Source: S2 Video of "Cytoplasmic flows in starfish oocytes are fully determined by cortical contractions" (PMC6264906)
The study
The authors film oocytes of the bat star Patiria miniata during meiosis I, when a surface contraction wave occurs, and combine imaging with modelling to ask how surface deformation relates to flow inside the cell.

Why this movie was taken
It is part of the 3D description of cell shape. A freely floating oocyte, treated with maturation hormone (1-methyladenine), was injected with Alexa647-labelled 10 kDa dextran to mark the cell volume and imaged on a Zeiss LSM 880 in Airyscan fast mode (25x water objective, z-slices 2 µm apart). The movie shows one panel: the outer surface computed from the fluorescence in Imaris (2 µm smoothing), inside a gridded box. The pale colour and shading are rendering, not signal. Scale bar 90 µm. Stacks were taken every 7 s according to the paper; the small printed clock appears to advance about 1 s per frame (to about 1 min 20 s over 81 frames), which does not fit, so true timing is uncertain.

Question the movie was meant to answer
Does the 3D shape of the oocyte surface change over time, and if so, where, and how is the change distributed around the cell?

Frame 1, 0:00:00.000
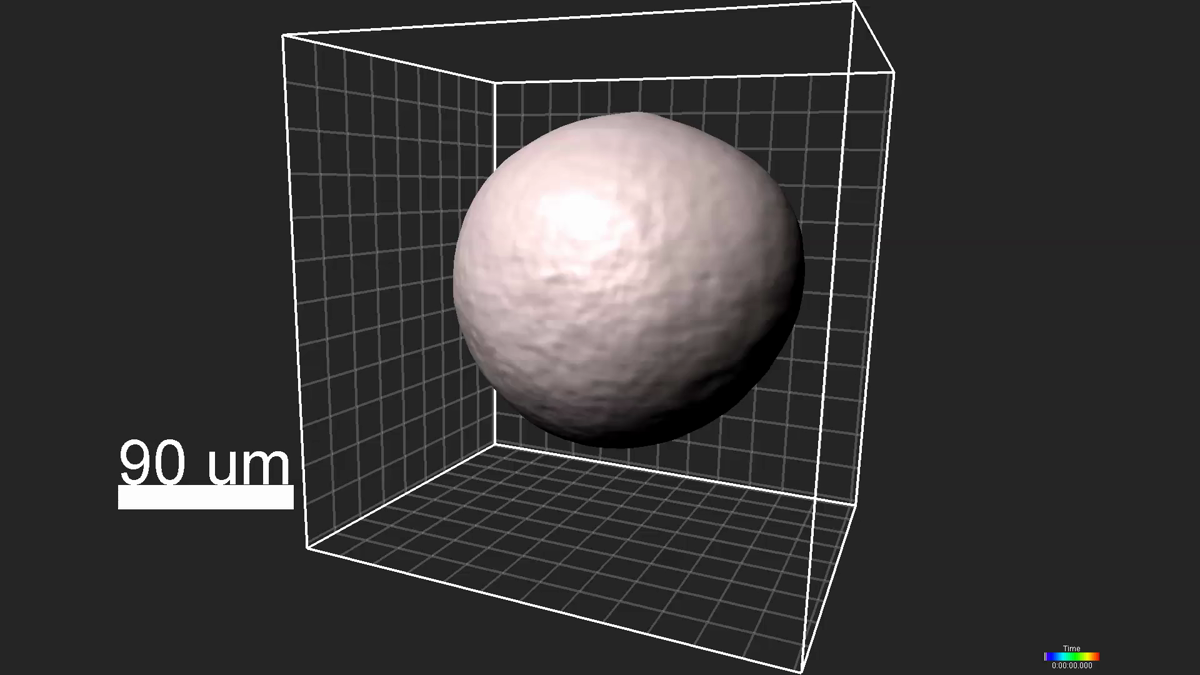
The cell is a bat star oocyte in meiosis I, a single cell roughly 180 µm across. Its yolky cytoplasm is enclosed by a thin actomyosin cortex whose tension sets its shape. From other work, 1-methyladenine releases the prophase arrest by activating Cdk1-cyclin B, the nucleus breaks down, and the spindle anchors at the animal pole. As Cdk1-cyclin B activity later falls, a band of Rho activity and myosin contraction flattens the cortex first at the vegetal pole and sweeps to the animal pole, arriving as the first polar body forms (PMC5636809). Because the cytoplasm is nearly incompressible, squeezing in one region should push it elsewhere, so the shape of the whole surface bears on how the cytoplasm flows. The injected dextran fills the cell volume, so this surface reports the cell's outline but not Rho, myosin or the spindle.

At the start the oocyte is close to round, with no constriction, furrow or polar body on the visible side, but it is already about 4% wider than long. One end rises to a blunt apex with a flatter shoulder beside it, and the flank near the opposite pole on the shaded side is also rather straight. Cortical tension may therefore already be uneven, although a resting asymmetry would look the same. The surface alone does not identify the apex as the animal pole. In the authors' fluorescence rendering of the same cell, a bright dextran pool reaches up to this apex, which suggests an eccentric region of the kind the nucleus leaves near the animal pole. The fine dimpling is near the smoothing limit and may be reconstruction noise.

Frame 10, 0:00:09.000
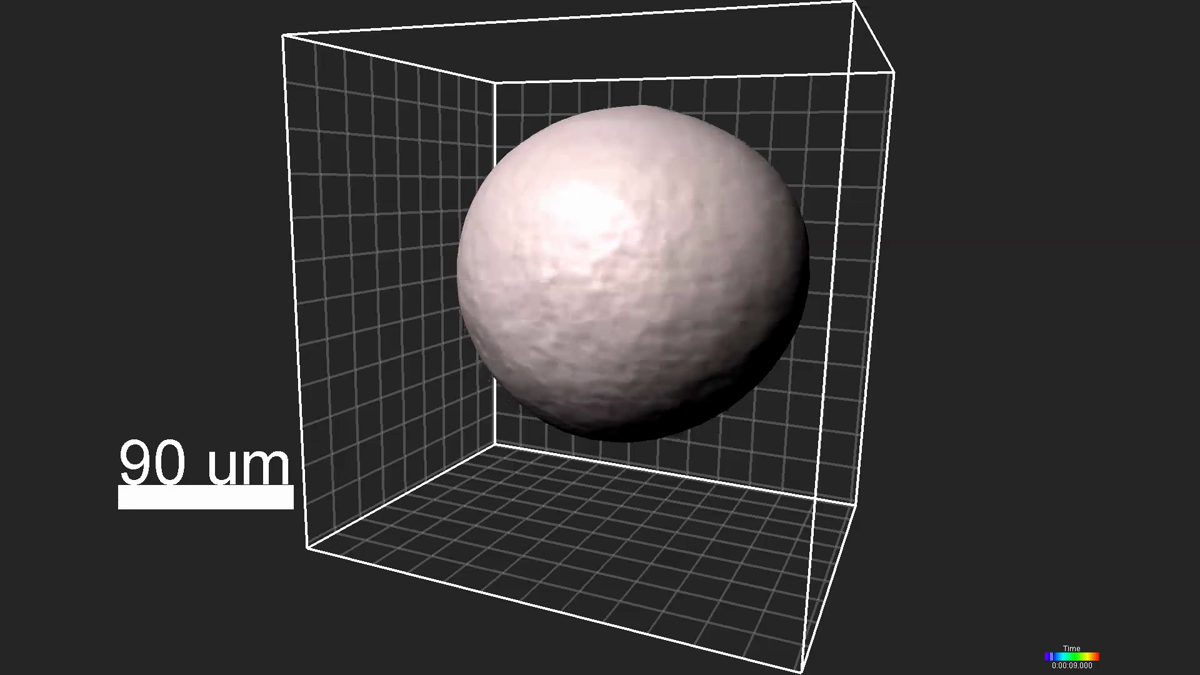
The oocyte holds its overall form, with one modest change: the flattened shoulder beside the blunt apex begins to fill out, while the apex itself persists. The filling is only partial, and the shoulder is still visibly flatter than its neighbours. Length stays the same and width grows by no more than 1 to 2 µm, so this looks like a small local redistribution of shape rather than a change in volume.

An even cortical tension would tend to round off such a flat area as cytoplasm moves in beneath it. A slight local fall in tension, or a weak squeeze elsewhere, could do the same. The surface alone cannot separate these, and a small roll of this freely floating cell could also turn the flat side out of profile. The whole cell does drift by about 3 µm, which is not deformation.

The straight flank near the opposite pole, on the shaded side, does not move or round up. It could be an early patch of contraction there, but with no travel toward the apex there is no clear sign yet of the surface contraction wave.

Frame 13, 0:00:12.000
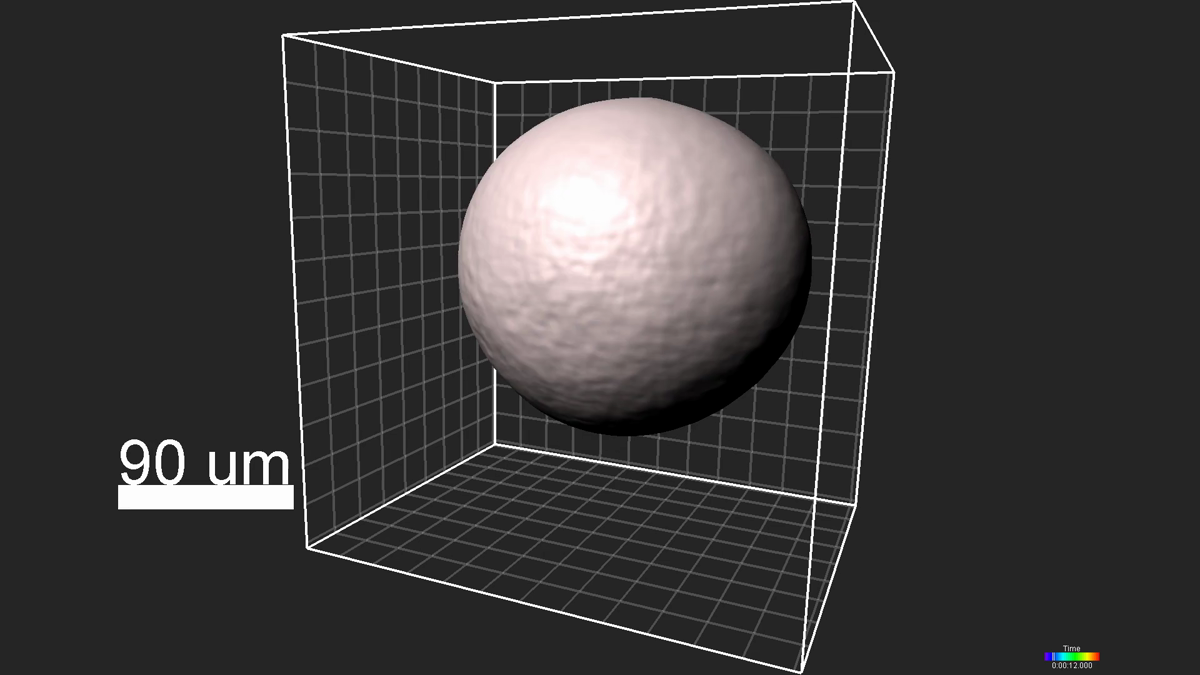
The oocyte holds its shape over this interval, and most of the movement is the whole cell drifting about 3 to 4 µm toward its apex side. The apex and the opposite side shift together and the cell's width and height barely change, so this is transport of a floating cell, or a small movement of the sample, rather than contraction.

The blunt apex persists with perhaps a slightly broader tip, and the shoulder beside it keeps the partial filling it gained. Both differences are close to the frame-to-frame variation. The steadiness of that shoulder means its earlier change was not a passing flicker, though a slight roll could still explain it.

The straight flank near the opposite pole also stays where it was. Cortical tension and the cytoplasm's pressure are therefore probably in a steady but not quite even balance. No flattened band has yet moved across the visible surface, so the surface contraction wave has not begun to travel, or is confined near the pole opposite the apex.

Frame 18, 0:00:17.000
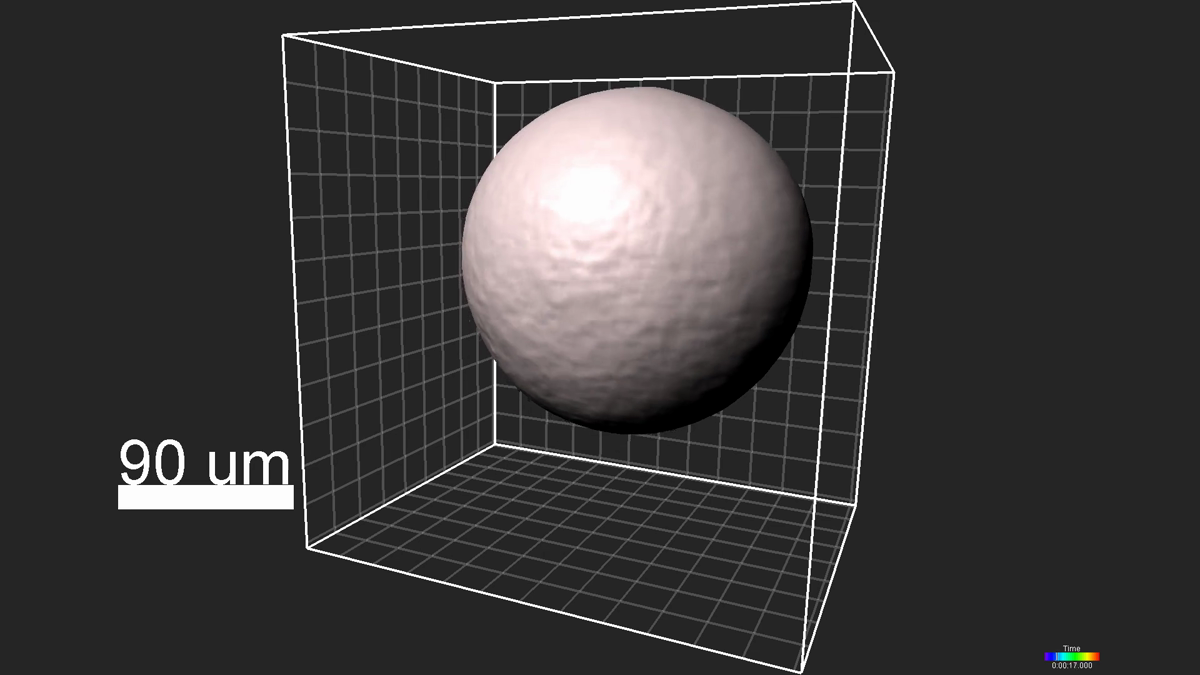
The oocyte's cortex has begun to deform in a way that looks like the surface contraction wave setting off. The straight flank near the pole opposite the apex, on the shaded side, rounds up, while the cortex at the cell's equator starts to lose curvature. Flattening has therefore left the far shoulder and is moving toward the apex side. From other work, this shift is how the contraction band appears in outline, starting vegetally and strongest near the equator (PMC5636809), which would make the end opposite the apex the vegetal one.

The oocyte also lengthens along the axis through the blunt apex. The apex advances about 5 to 6 µm while the opposite side moves only about 1 µm, so that axis gains 4 to 5 µm (about 2.5%). The width does not grow and perhaps narrows by a micrometre, which argues against the cell simply coming nearer the viewer. The advance quickens in the second half.

With a nearly constant volume, a tightening middle should press cytoplasm toward both ends. Much of the apex's advance is still drift of the whole cell by about 3 µm. The change in curvature is small and is seen only in profile, so a slow roll of an uneven cell could contribute.

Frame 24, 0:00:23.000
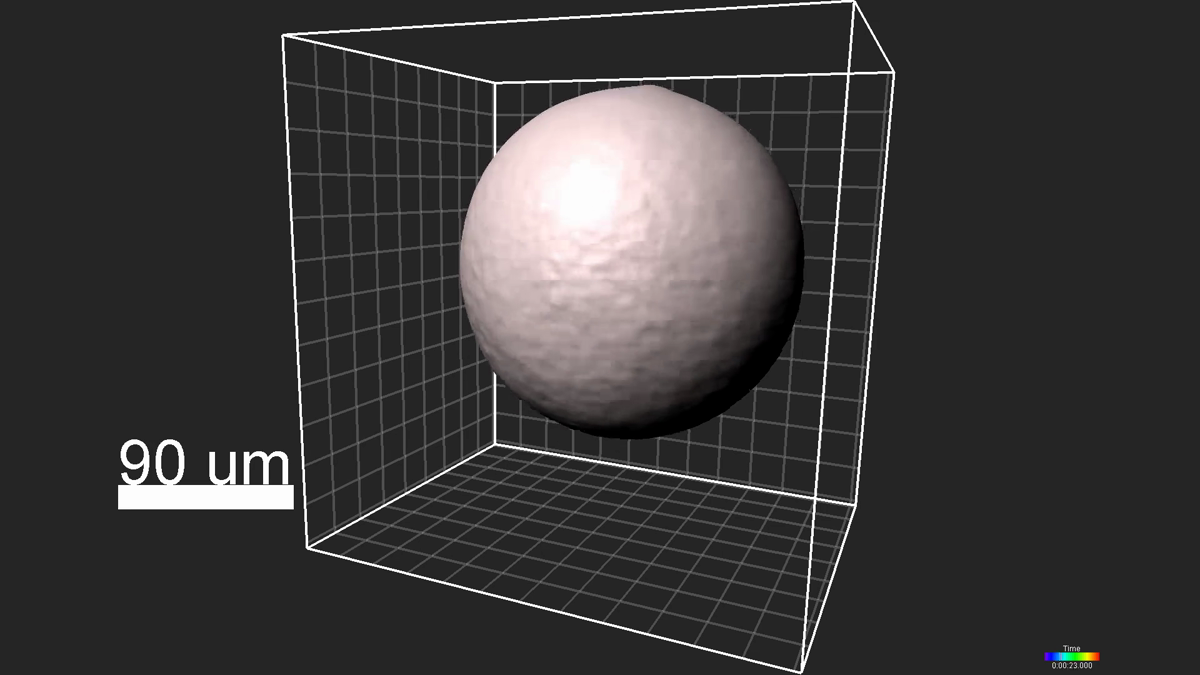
A contracting band is now squeezing the oocyte around its equator, so the cell lengthens along the apex axis while it narrows across it. Both equatorial flanks have lost curvature and become the flattest parts of the outline there, whereas before they were the most curved. Length gains about 4 µm and width loses about 4 µm. Measured from the cell's centre, both flanks draw in by about 1.6 µm and both ends move out by about 1 µm. The shaded flank appears to retreat alone only because the whole cell also drifts sideways by about 2 µm.

This is the opposing change expected when cytoplasm of nearly constant volume is pushed from the middle toward both poles. The outline has passed through round into slightly longer than wide. Because flattening lay near the pole opposite the apex earlier and now lies at the equator, the surface contraction wave is probably about halfway along its path. Actomyosin is its likely driver, from other work, but is not labelled here.

The apex also sharpens into a low peak. Cytoplasmic pressure pushing against cortex that the band has not yet reached could do this, perhaps helped by weaker cortex there. A slow roll could not easily flatten both flanks at once.

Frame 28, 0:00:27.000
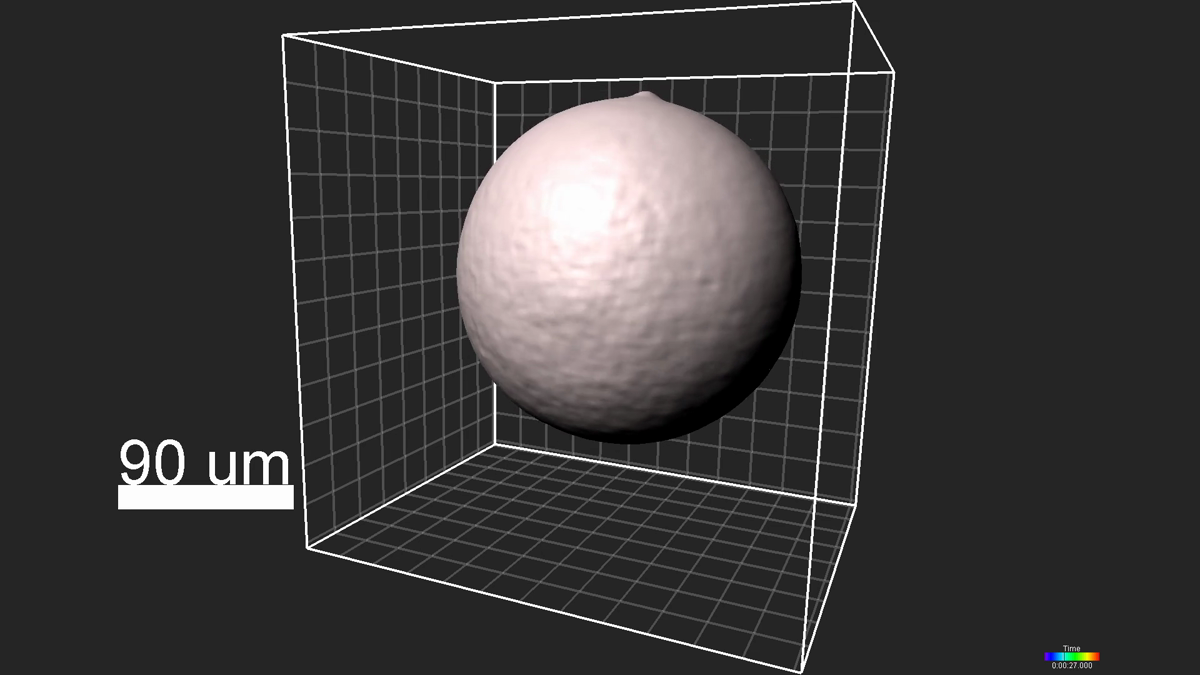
The oocyte is now pushing out a small, distinct bump at the apex, probably the start of the first polar body. The low peak narrows progressively until it stands about 4 µm proud on a base roughly 15 µm wide, and its slopes turn from straight to concave. The cell also drifts a few micrometres away from its apex side, but the surface around the bump falls back further than the tip, so this is real local deformation.

The body begins to lose its elongation, shortening by nearly 3 µm while its width holds, and it is still slightly longer than wide. Both equatorial flanks stay flattened for most of the interval and only start to round up at its end. The bump therefore rises while the contraction wave is still leaving the equator, before it has reached the apex. In another starfish, too, the oocyte regains a spherical shape at the onset of bulging, with tension still lower at the animal pole than at the vegetal pole (PMC3832532).

In that species the cortex at the top of the animal pole weakens and bulges outward, while tension rises around its base. A similar mechanism is likely here, though no pinched neck is visible. The bump makes the apex the likely animal pole. A cortical bleb remains possible.

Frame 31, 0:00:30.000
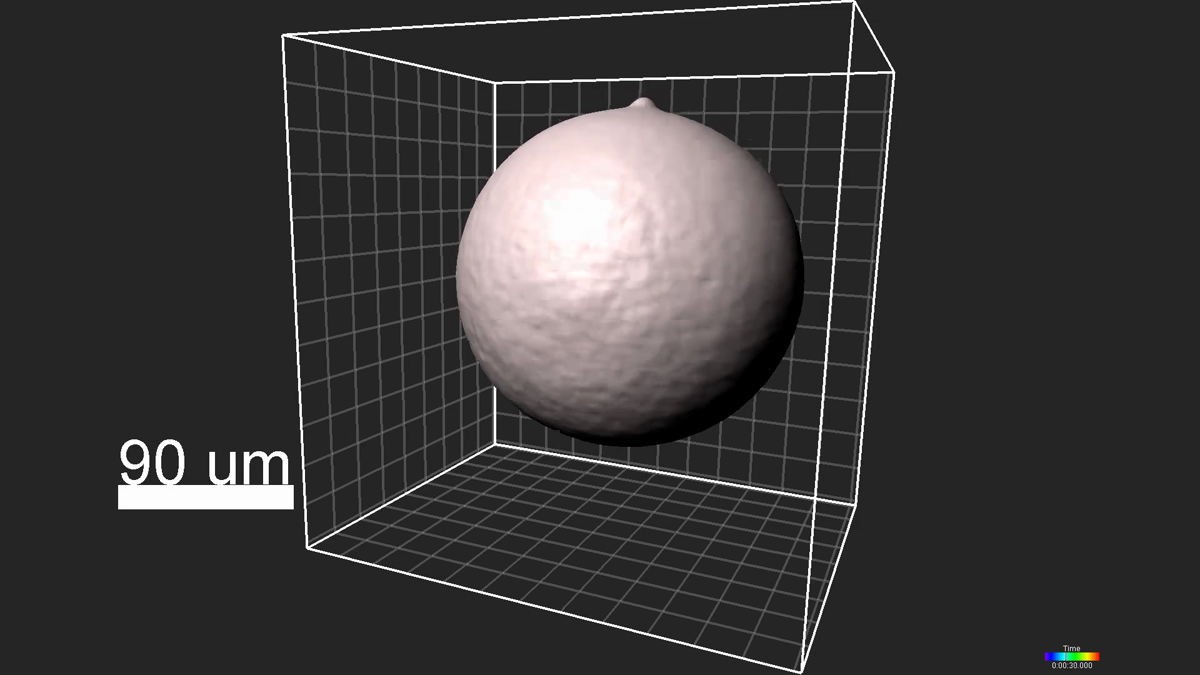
The cortex around the likely animal pole is now drawing in while the small bump stays standing, so the bump becomes more distinct. The surrounding cap recedes about 4 to 5 µm and the bump's tip only 3 to 4 µm, leaving the bump roughly 5 to 6 µm proud, with steeper sides and a rounded tip. The oocyte shortens by about 3 µm along its apex axis and widens across it by 1 to 2 µm, reversing the earlier elongation.

The opposite end moves outward by about 1 µm, but only because the whole cell shifts that way by about 3 µm. Measured from the cell's centre, both poles come in by about 1.5 µm and both equatorial flanks move out by about 0.5 µm. The equator is also regaining its curvature while the cortex beside the bump starts to flatten.

The simplest reading is that the contraction wave has left the equator and is entering the animal cap, letting the relaxed flanks bulge again. Cytoplasm should then move away from the animal pole and into the widening equator. The bump's persistence and growth make a transient bleb less likely and favour an emerging polar body. It still has no narrow neck, so there is no sign of cytokinesis.

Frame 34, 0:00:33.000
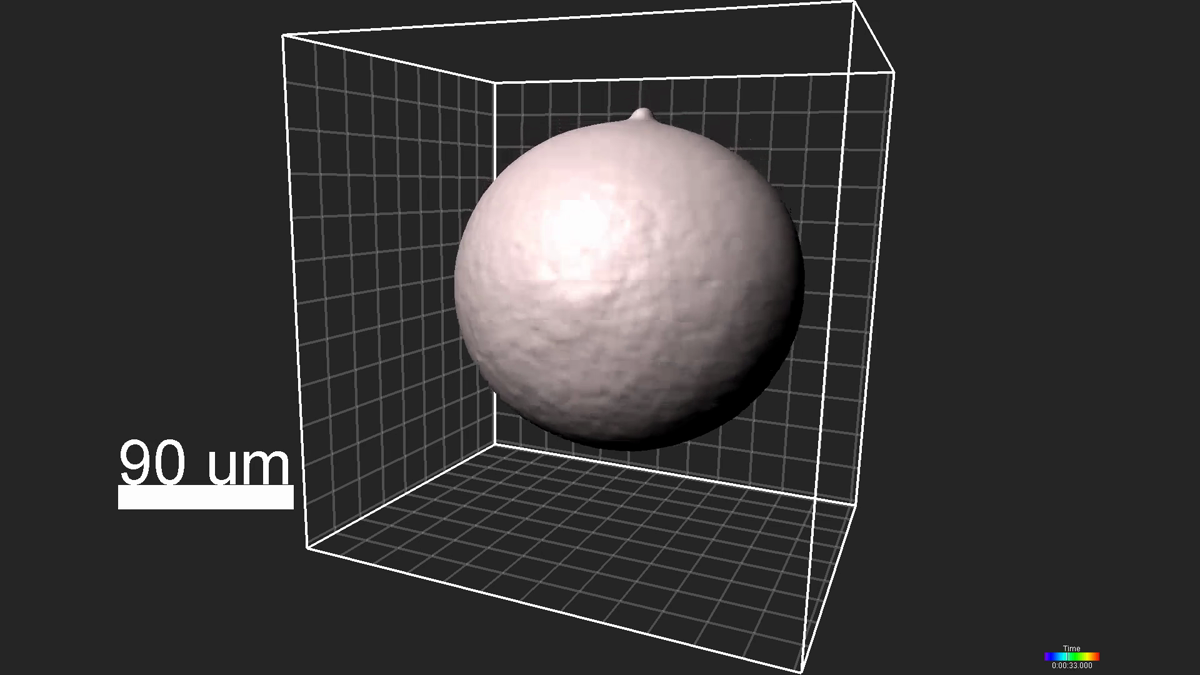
The oocyte keeps flattening along its animal-vegetal axis while the small bump stays up, which extends the reversal seen in the last note. The cap falls back by a further 6 to 7 µm and the opposite end moves outward by about 2 µm, but the whole cell shifts toward its vegetal side by about 4 µm. Measured from the cell's centre, both poles come in by 1.6 to 1.8 µm. The body loses roughly 5 µm along the axis, while its width grows by only about 1 µm. The cell is now clearly wider than it is long.

The cortex around the bump loses curvature faster than the vegetal cortex does, so the wave's contraction is probably now in the animal cap. It would press cytoplasm away from the animal pole and into the equator. In the authors' fluorescence rendering of the same cell, the bright dextran pool beneath the cap moves away from the animal pole at this time, which fits such a flow. Some volume may go into flanks facing toward or away from the viewer.

The bump's tip recedes slightly less than the cap, so it now stands 6 to 7 µm proud, with a more knob-like profile. A tightening ring at its base, with cytoplasmic pressure, would do this, but the dextran surface cannot show such a ring. A true neck is still not resolved.

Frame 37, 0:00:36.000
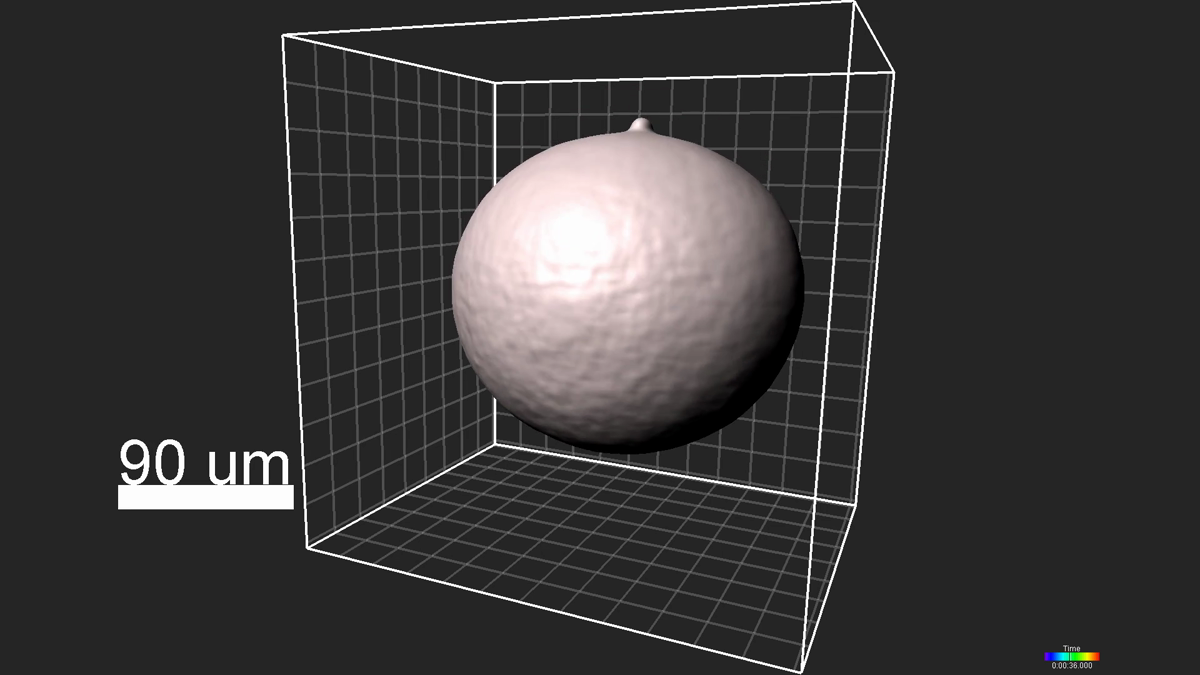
The oocyte's animal cap is still contracting, and the flattening has not yet slowed. The cap around the bump recedes steadily by about another 6 µm, while the vegetal side moves outward by only 1 to 2 µm and the width grows by about 1 µm. Part of this is a shift of the whole cell by nearly 4 µm. Measured from the cell's centre, the animal cap comes in by 2 µm and the vegetal cap by 1.7 µm. The body is now 8 to 10% wider than it is long.

The shoulders beside the bump straighten, so the animal cap becomes a broad, shallow dome. The vegetal cap flattens too, but less. That difference in curvature, more than the displacement, fits tension concentrated in the animal cortex, probably the wave's last stage. Cytoplasm should be driven away from the animal pole toward the equator, whose flanks are now strongly curved. The flow itself is not visible here.

The bump is carried along with the cap and keeps its height, perhaps gaining up to 1 µm, so its earlier growth has nearly paused. It remains a rounded knob with a flared base and no resolved neck, so cytokinesis cannot be called. Fine ripples on the vegetal half look stronger and may be slack cortex wrinkling, but they are near the smoothing limit.

